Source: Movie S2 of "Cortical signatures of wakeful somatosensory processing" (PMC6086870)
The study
The authors image voltage through the thinned skull of head-fixed mice, over the dorsal cortex of both hemispheres, and compare responses to whisker air puffs across brain states. CaMK2A-tTA;tetO-chiVSFP mice express the voltage indicator chiVSFP Butterfly in cortical pyramidal neurons.

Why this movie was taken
It maps the response by cortical area in the "wakening" condition (light pentobarbital, wearing off during the session). It is a grand average of 13 datasets from 5 mice, registered to the Allen atlas; each area has one colour, its spatial average. Colour is the acceptor/donor ratio change (ΔR/R), -0.15 to 0.15%: red is depolarisation, blue hyperpolarisation, white near baseline. Nose is up. The inset marks the whiskers on the image left; right-puff trials were mirrored, so the right hemisphere should be contralateral. The puff lasted 20 ms; the printed clock (ms) appears to count from the stimulus. Frames are about 6.7 ms apart (150 Hz). No scale bar; the corner square is not explained.

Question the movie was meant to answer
Does voltage change across cortical areas of the two hemispheres after a whisker puff, and if so where, when and in which direction?

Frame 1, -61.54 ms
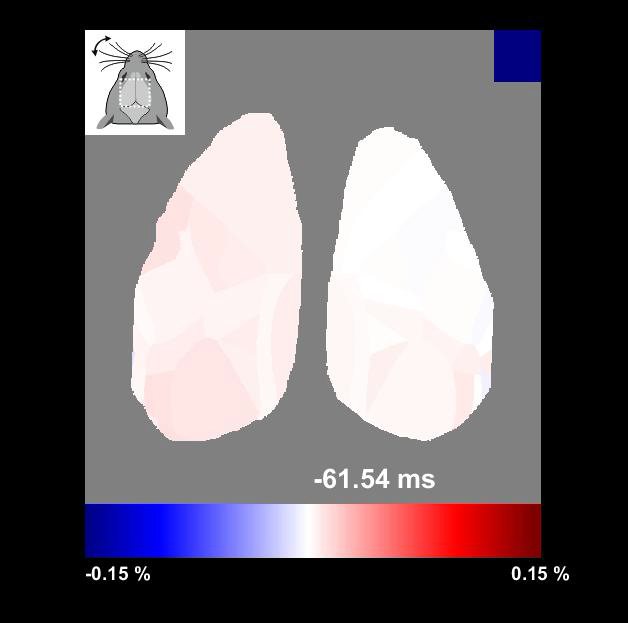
The system is the pyramidal cell population of the dorsal cortex in both hemispheres, seen through chiVSFP, whose donor and acceptor fluorescence shift in opposite directions with membrane voltage. Each atlas area reports one pooled value, probably dominated by subthreshold potentials in superficial dendrites, so single spikes and excitatory versus inhibitory inputs cannot be told apart. From other work, whisker deflection excites follicle mechanoreceptors of trigeminal ganglion neurons. Brainstem trigeminal nuclei relay this across the midline to the thalamus, which drives the contralateral barrel cortex within roughly 10 ms. Barrel cortex then recruits secondary somatosensory and motor cortex, and the other hemisphere through the corpus callosum. The puff will test how far and in what order this spreads while pentobarbital, which strengthens GABA-A inhibition, wears off.

About 60 ms before the puff, the cortex is at rest on average. The hemisphere ipsilateral to the coming puff sits very slightly depolarised, most in its posterior visual and anterolateral areas, while the contralateral one, including its somatosensory region, lies almost at baseline. These offsets are a small fraction of the ±0.15% scale and follow no sensory pathway, so they are probably spontaneous activity or noise left after averaging, and give the floor for judging a response.

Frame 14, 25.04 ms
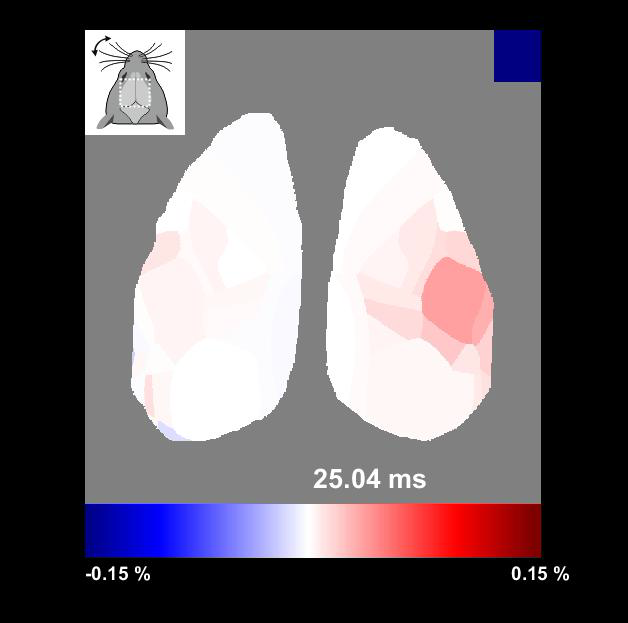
The barrel cortex contralateral to the puffed whiskers has begun to depolarise, confirming which hemisphere receives the input. It was still at baseline at about 18 ms, but by 25 ms its pooled signal is just over a fifth of full scale, well above the resting floor of about 5%. This fast, local onset fits thalamic volleys exciting layer 4 and deep pyramidal cells, whose synapses then depolarise superficial dendrites. The lag beyond 10 ms probably includes air travel, indicator kinetics and frame sampling.

The lateral strip that probably includes secondary somatosensory cortex is nearly as depolarised already, at almost a fifth. In other work its response to whiskers trails that of primary cortex by only about 3 ms (PMC6972923), less than one frame here, so parallel thalamic input is plausible as well as corticocortical relay. The parietal belt behind and the nearer of the face areas ahead depolarise more weakly, which horizontal axons or scattered light through thinned skull could produce. Frontal motor cortex stays near baseline.

The ipsilateral barrel area remains within the resting floor, so callosal recruitment is not yet demonstrable. Its hemisphere's earlier slight depolarisation faded before the puff, supporting spontaneous drift or noise.

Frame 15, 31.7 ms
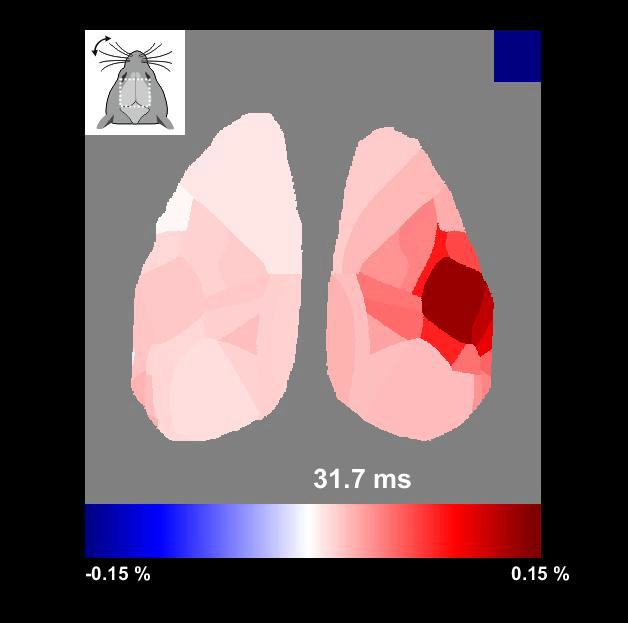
The contralateral barrel cortex is amplifying its response explosively: within a single 6.7 ms frame its pooled depolarisation climbs from just over a fifth of full scale to nearly nine-tenths. Converging thalamic volleys plus recurrent excitation among pyramidal cells probably drive this, summing in superficial dendrites before inhibition catches up. The puff ended about 10 ms earlier, but input still in transit and recurrent activity can sustain the rise.

The lateral strip that probably includes secondary somatosensory cortex rises almost as far, to about 80%, and the unassigned somatosensory zone and the parietal belt follow strongly, while limb and trunk areas rise less and motor, visual and midline cortex only weakly. This gradient fits horizontal and corticocortical recruitment, though scattered light could inflate the immediate neighbours.

The ipsilateral hemisphere now depolarises too, weakly and broadly, to about 10%, least in frontal and foremost face cortex. Callosal input is plausible at this latency, but its barrel area does not stand out, so diffuse or shared signal remains possible. No area clearly hyperpolarises.

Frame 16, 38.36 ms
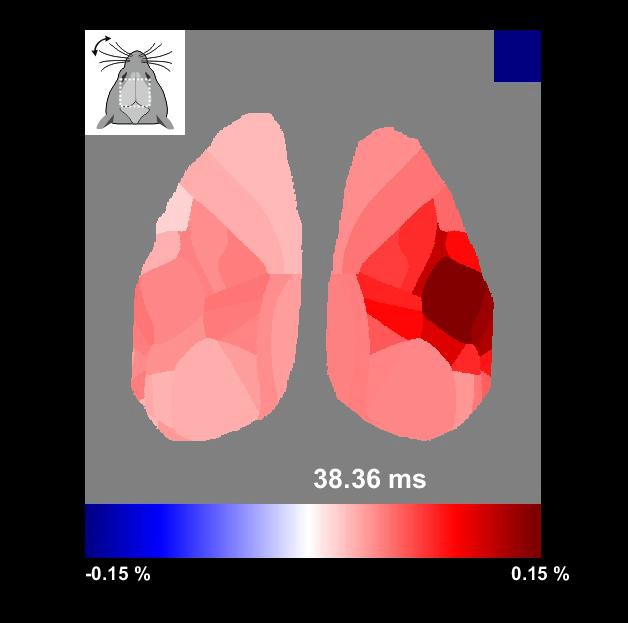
The contralateral barrel response is now spreading into a two-hemisphere cortical depolarisation. The barrel cortex has reached the top of the scale, so its true amplitude and any slowing are hidden. The fastest visible gains are now outside it: the parietal area behind the trunk zone climbs from over a third to about 60% of full scale, and the trunk and limb areas from about 30% to roughly half. The lateral strip and the zones bordering the barrel field stand higher still.

Contralateral motor, visual and midline areas roughly double, primary motor cortex leading secondary motor. Direct barrel-to-motor projections probably contribute, but the similar visual rise argues for broad horizontal or shared thalamocortical recruitment as well.

The ipsilateral somatosensory areas more than double, to about 30% of scale, with frontal cortex weaker. Callosal transfer is likely, yet the barrel area does not exceed the trunk and parietal areas, so this is no mirror image of the contralateral focus. No area hyperpolarises; any inhibition remains masked in these pooled signals.

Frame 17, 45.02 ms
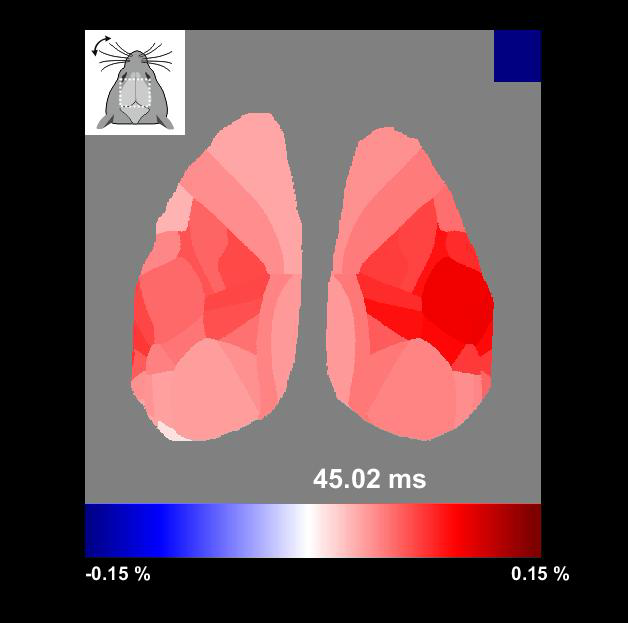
The contralateral barrel cortex has passed its peak and is repolarising while the ipsilateral hemisphere is still depolarising. The barrel signal falls within one frame from the top of the scale to about two-thirds, well beyond the resting floor. The secondary somatosensory strip and bordering zones fall too, while trunk and limb areas slip only slightly and motor cortex holds, so the contralateral focus is flattening. Fading thalamic drive, synaptic depression and fast feedforward and feedback inhibition, probably from parvalbumin interneurons, could each end the barrel peak. The signal stays well above baseline, so this is decay, not net hyperpolarisation.

Ipsilateral somatosensory areas climb from about 30% to 35-45% of scale, led by the lateral strip, hindlimb and trunk areas, with the barrel area behind at about 36%; motor cortex also rises. This lag supports callosal relay, and in other studies callosal axons from primary somatosensory cortex favour its border with secondary somatosensory cortex over the barrel field itself (PMC7959694). Shared thalamic or arousal-related input remains possible.

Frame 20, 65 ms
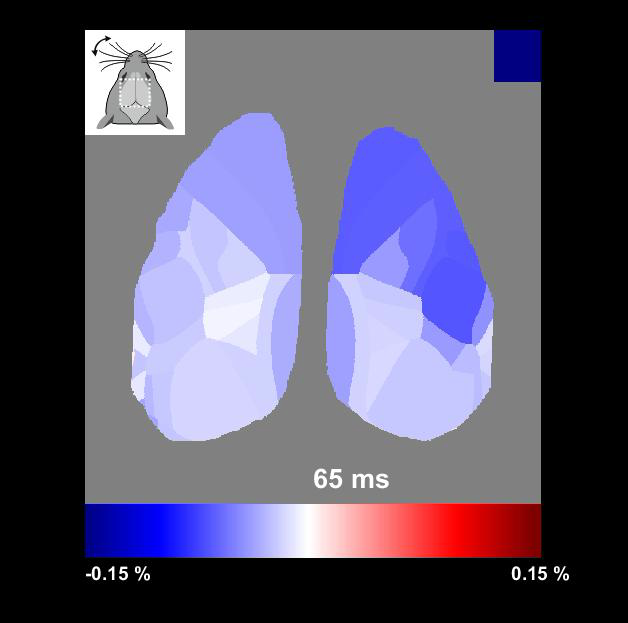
The cortex swings from depolarisation to net hyperpolarisation, fastest where the whisker response was strongest. The contralateral barrel cortex falls from about two-thirds of full scale to just over a quarter in one frame, below the trunk area. It crosses baseline by 58 ms and reaches nearly half scale negative at 65 ms. Contralateral motor cortex crosses too and ends as negative, although its depolarisation was much smaller, so inversion does not simply scale with peak amplitude. Trunk, parietal and ipsilateral somatosensory areas are still slightly positive at 58 ms and only weakly negative now.

Feedback inhibition through GABA-A receptors, probably prolonged by residual pentobarbital, and loss of recurrent and thalamic drive could both take pyramidal cells below their pre-puff level. GABA-B currents may just be starting. Baseline correction or filtering could add undershoot.

The contralateral lateral strip crosses baseline together with the barrel cortex, as expected of secondary somatosensory cortex. Small zones behind it along the posterolateral edge of both hemispheres are still positive at 58 ms. They may be auditory cortex hearing the puff; in other voltage imaging, whisker air puffs drive auditory as well as barrel cortex (PMC5883328).

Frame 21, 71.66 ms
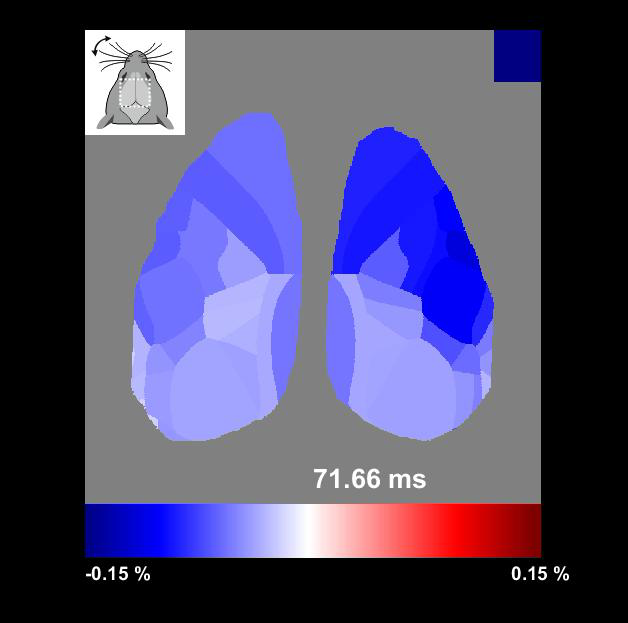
Net hyperpolarisation now spans nearly the whole dorsal cortex of both hemispheres, still centred on the contralateral whisker-motor territory. The contralateral barrel cortex deepens from nearly half to about two-thirds of full scale, a smaller step than during its earlier plunge, so its swing is slowing. The orofacial zone just ahead of it is slightly more negative, and motor cortex follows close behind at about 60%.

Ipsilateral barrel cortex drops from roughly 15-20% to 35-40%, a step almost as large as the contralateral one despite its weaker, later depolarisation. Callosal or corticothalamic loops probably recruit inhibition there, or withdraw excitation from recurrently active cells, and slow GABA-B currents could now contribute. Visual and parietal areas fall less, to about a quarter of scale or slightly more, so a brain-wide component is also likely, although baseline handling could inflate it.

The zones of the posterolateral edge that stayed positive longest have joined in at about 20% negative or more, no closer to baseline than ipsilateral trunk and parietal cortex, so their late depolarisation is over.

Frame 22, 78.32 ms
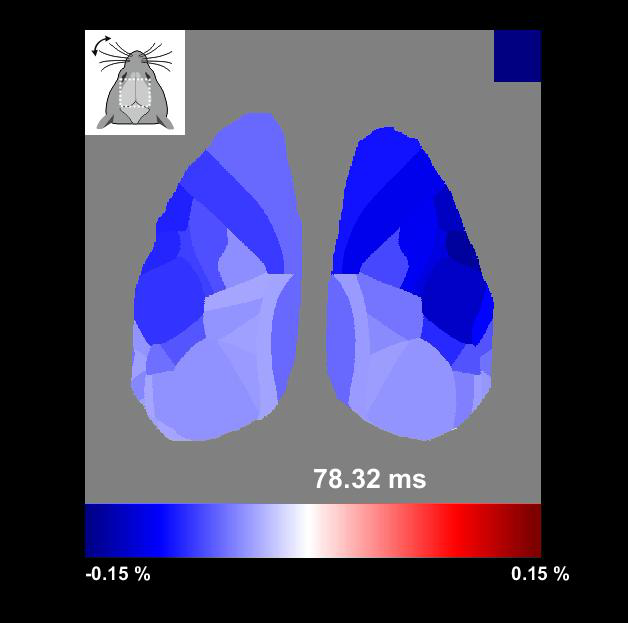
Hyperpolarisation keeps deepening, and it is becoming a whisker-face pattern in both hemispheres. The contralateral barrel cortex goes from about two-thirds to roughly 80% of full scale, while the orofacial zone ahead of it nears the scale limit. Primary motor cortex gains less and now separates from secondary motor cortex, which barely moves.

Ipsilateral barrel cortex drops again, from under 40% to just over half of scale, and now stands out from the trunk and visual areas together with the anterolateral face zones and primary motor cortex. Its earlier depolarisation never showed such a focus. Callosal axons driving local interneurons, or thalamocortical loops losing excitatory drive on both sides, could produce this partial mirror image. GABA-B currents fit the continued deepening but are untested here.

Visual cortex sinks only slightly, so a shared drift or baseline error cannot explain the pattern alone. The ipsilateral posterolateral edge is now about as negative as visual cortex, near 30%, with no trace left of its late depolarisation.

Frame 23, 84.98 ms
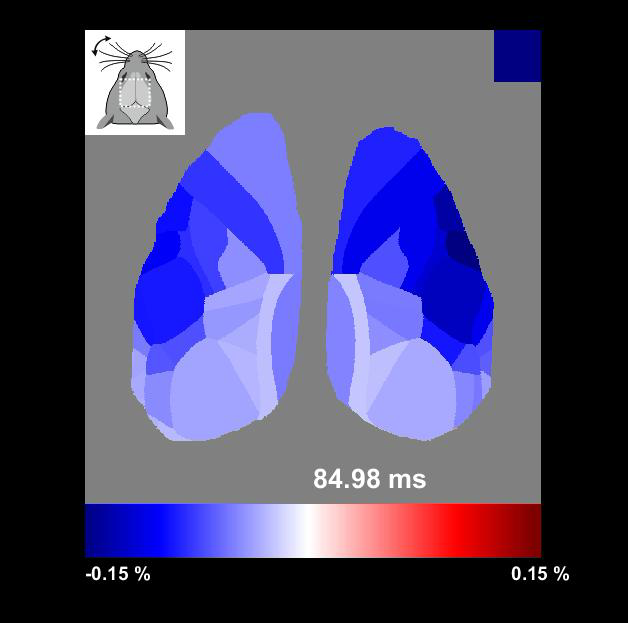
The two hemispheres are splitting into a medial and posterior cortex that starts to recover and a lateral whisker-face cortex that stays hyperpolarised. The contralateral barrel cortex hardly moves, from about 80% to just over 80% of full scale, so it is near its trough. The orofacial zone ahead of it reaches the scale limit, which hides any further deepening, and the zone behind the barrel field still sinks. Ipsilateral barrel cortex also deepens, from just over half to about 60%, but by a smaller step than before, with its face zones slightly more negative.

Visual, midline and secondary motor areas of both hemispheres meanwhile rise slightly, while contralateral primary motor cortex holds. These opposite directions argue further against a shared drift. Different decay times of inhibition could explain the split: the weakly driven areas probably regain excitatory input first, while slow GABA-B currents or lost thalamocortical and recurrent drive hold the somatosensory network down. The pooled voltage cannot separate these.

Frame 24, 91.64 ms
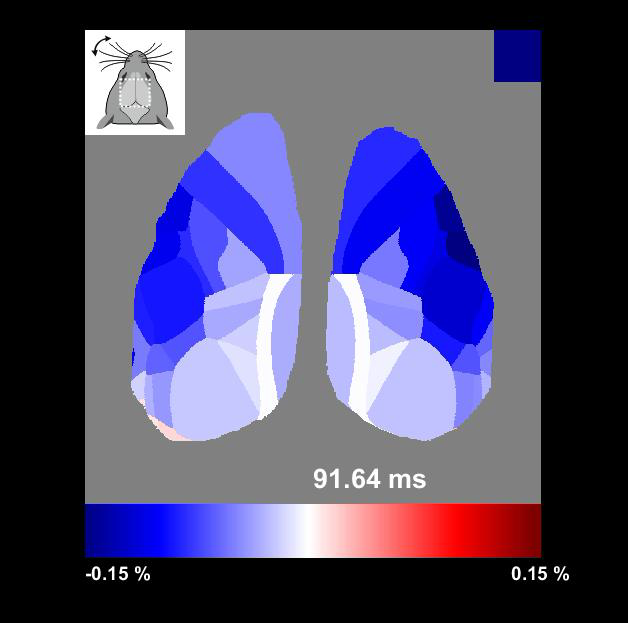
The medial and posterior cortex now recovers quickly in both hemispheres, while the whisker-face network has only reached the bottom of its hyperpolarisation. The strip that is probably lateral retrosplenial cortex returns to baseline from about 15-20% of full scale negative. Its medial neighbour sheds roughly 40% and visual cortex a quarter to a third, and trunk and limb areas recover more modestly. The contralateral barrel cortex rises only slightly, to about 80%, supporting a trough near 85 ms; its ipsilateral counterpart holds near 60%.

The face zones ahead lag further: the contralateral foremost one still deepens towards the limit, and the ipsilateral ones sink a little more. Motor cortex barely moves. Recovery therefore grades from midline to lateral cortex, with no visible travelling front. Stronger or slower inhibition in the whisker-face network, or delayed return of its thalamocortical drive, could explain it.

The midline part needs caution. The pixel-resolved companion movie of the same data shows vessel-shaped negative lines appearing from about 78 ms, absent during the strong early depolarisation. Blood-volume responses usually lag by about 0.4 s (PMC5883328), so a small puff-triggered movement shifting the brain is a likelier source, and it could colour the medial averages.

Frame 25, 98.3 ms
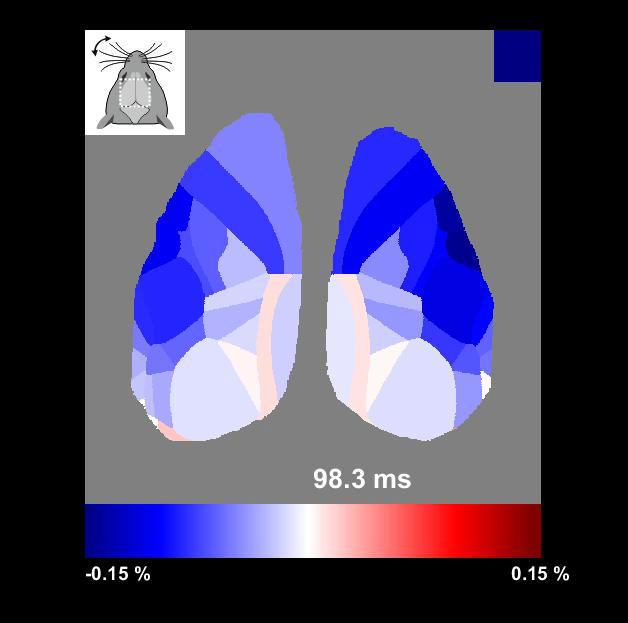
The recovery of the medial and posterior cortex continues, and the whisker somatosensory areas now begin to join it. Contralateral barrel cortex eases from about 80% to 75% of full scale negative and its ipsilateral counterpart from just over 60% to just under. The zone behind the contralateral barrel field and the adjoining limb area recover more, so inhibition is probably waning first around the whisker focus.

Motor cortex and the contralateral face zones, still near the scale limit, barely move. Secondary motor cortex is medial yet stalled, so my midline-to-lateral gradient was too simple: recovery also lags toward the front. Slower inhibition or delayed return of thalamocortical and corticocortical drive could hold these areas down.

Visual cortex halves its remaining deficit, while the probable lateral retrosplenial strips turn slightly positive in both hemispheres. This may start a rebound depolarisation as inhibition lifts, but it remains close to the resting floor. The posterolateral edges also rise, to baseline contralaterally and slightly above it ipsilaterally.

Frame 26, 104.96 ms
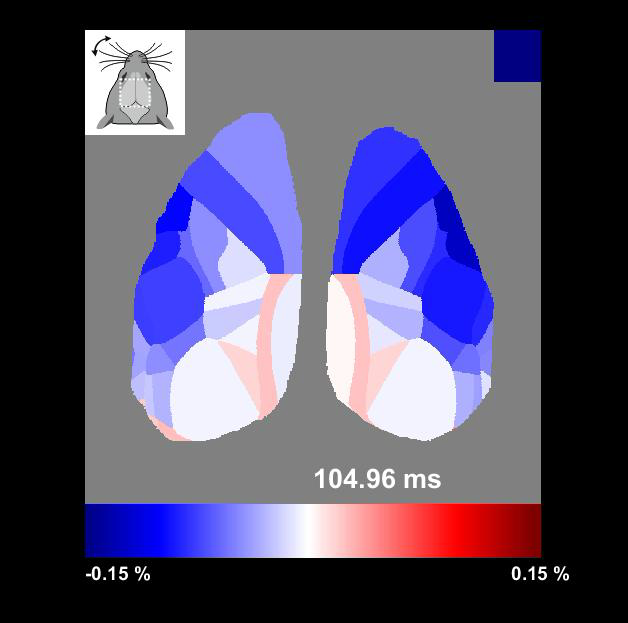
The whole whisker-face network is now recovering, while a weak midline rebound gains support. Contralateral barrel cortex rises from about 75% to 60% of full scale negative, a faster step than in the last frame, and its ipsilateral counterpart goes from just under 60% to about 50%. Even the contralateral foremost face zone leaves the scale limit. Motor cortex gains only a few percent in both hemispheres, so the frontal lag persists.

The probable lateral retrosplenial strips at least double, to about 15% positive on both sides, and the adjoining medial visual zone follows to about 10%, while primary visual cortex nears baseline. This bilateral growth over successive frames makes noise less likely. Rebound excitation as inhibition lifts, or returning thalamocortical drive, could produce it, though the vessel-shaped signal in the companion movie is growing over the same frames, and a slow shared oscillation or baseline handling remains possible. The contralateral posterolateral edge slips slightly negative, close to the resting floor, so its return to baseline was not a rebound.

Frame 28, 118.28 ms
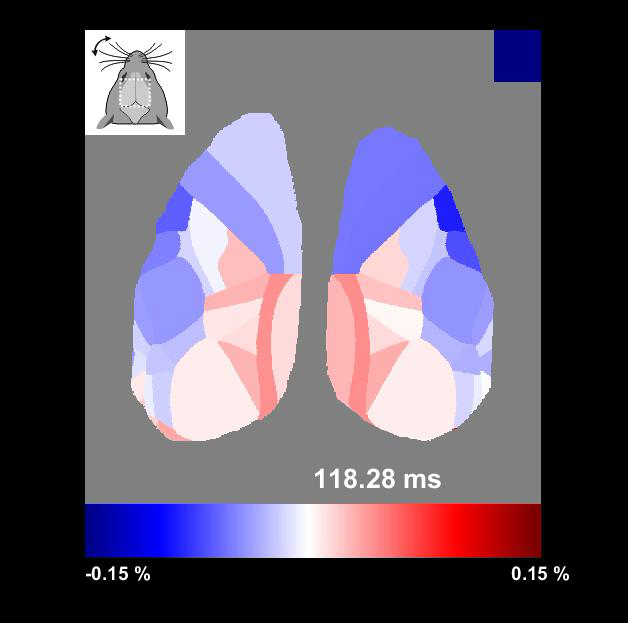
The cortex now recovers quickly everywhere, and the midline rebound widens into a bilateral medial and posterior depolarisation. The probable lateral retrosplenial strips roughly double again, from about 15% to over 25% of full scale, well above the resting floor. Hindlimb and trunk areas cross from negative to positive on both sides, while primary visual cortex is only marginally positive. In the pixel-resolved companion movie the retrosplenial rise is concentrated at the posterior midline, while the vessel crossing further forward stays negative, so a strip average mixes the two. Thalamic rebound firing, returning corticothalamic drive or movement-related input could contribute, as could brain displacement by movement or a slow oscillation.

Contralateral barrel cortex climbs from about 60% to 30% negative, and its ipsilateral counterpart from about 50% to just under 30%. This near-equality suggests bilateral release from inhibition or returning shared drive, rather than a new whisker volley. The frontal lag is closing too: contralateral primary motor cortex speeds up and matches secondary motor cortex near 35% negative, still more negative than ipsilateral motor cortex. The contralateral foremost face zone stays most hyperpolarised, near 60%.

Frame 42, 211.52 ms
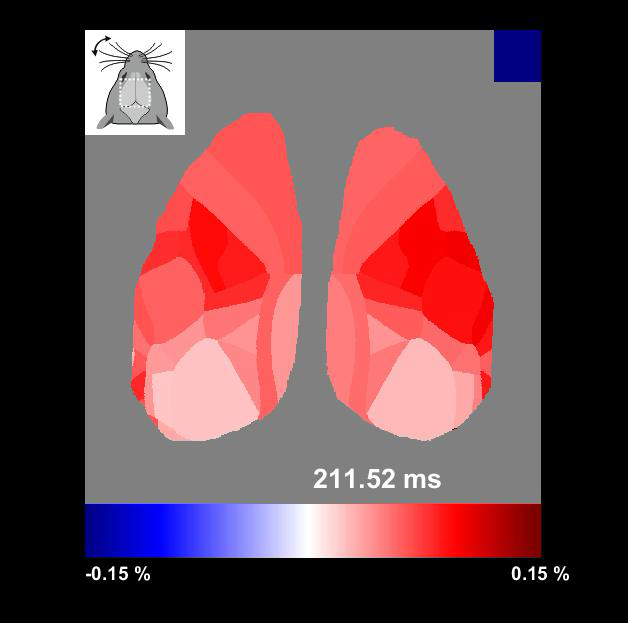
The cortex has swung into a second, slower depolarisation that involves both hemispheres and shifts from midline to whisker, face and limb cortex. The probable retrosplenial strips climb first, to over half of full scale around 150-165 ms, then fall back to just under 40%. Visual cortex peaks early too and drops below 20%. Contralateral barrel cortex crosses baseline by about 132 ms and keeps rising to roughly 60%, while its ipsilateral counterpart crosses later and reaches about 40%. The face zones, held down longest, catch up last, and motor cortex climbs to about 40%.

The renewed contralateral lead adds a lateralised component to the shared release I inferred at 118 ms. Thalamic rebound, recurrent and corticocortical re-entry could produce it. Strong bilateral limb and face signals also suggest feedback from puff-triggered movement or arousal, untested here; in other voltage imaging, running depolarises limb cortex (PMC5883328). In mice trained to detect a whisker deflection, a long-lasting biphasic barrel depolarisation accompanies good performance (PMC4915810). The midline decline argues against a uniform drift, but the vessel-shaped signal peaks near 160 ms too, so part of the midline peak may not be voltage.

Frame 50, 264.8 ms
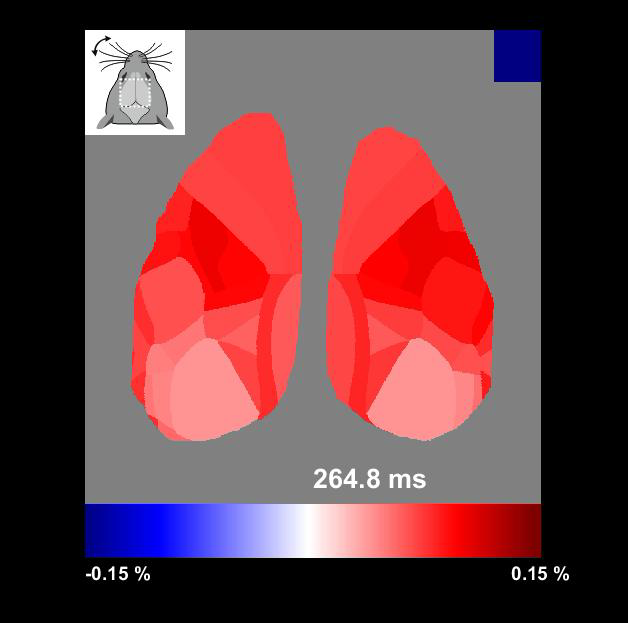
The late depolarisation has become a sustained state across both hemispheres, with the contralateral whisker focus levelling off while the midline and visual cortex climb again. Contralateral barrel cortex gains only a little, to just over 60% of full scale near 231-238 ms, then slips below 60%. Limb and face zones keep their high level, close to 65-70% in both upper-limb areas, so the network's centre is no longer the whisker area. Motor cortex rises from about 40% to 45-50%.

The probable lateral retrosplenial strips go from about 40% to over 50%, and visual cortex, after a slight further dip, from under 20% to over 25%. Their earlier decline was therefore a transient dip, not a lasting handover to lateral cortex.

Arousal or movement feedback probably sustains this broad, nearly bilateral state, with recurrent corticothalamic activity. The renewed midline rise could also be a slow rhythm, though one dip cannot establish it. Opposite trends in barrel and midline cortex still argue against pure drift, but incompletely cancelled blood-flow signals become a greater concern at this latency.

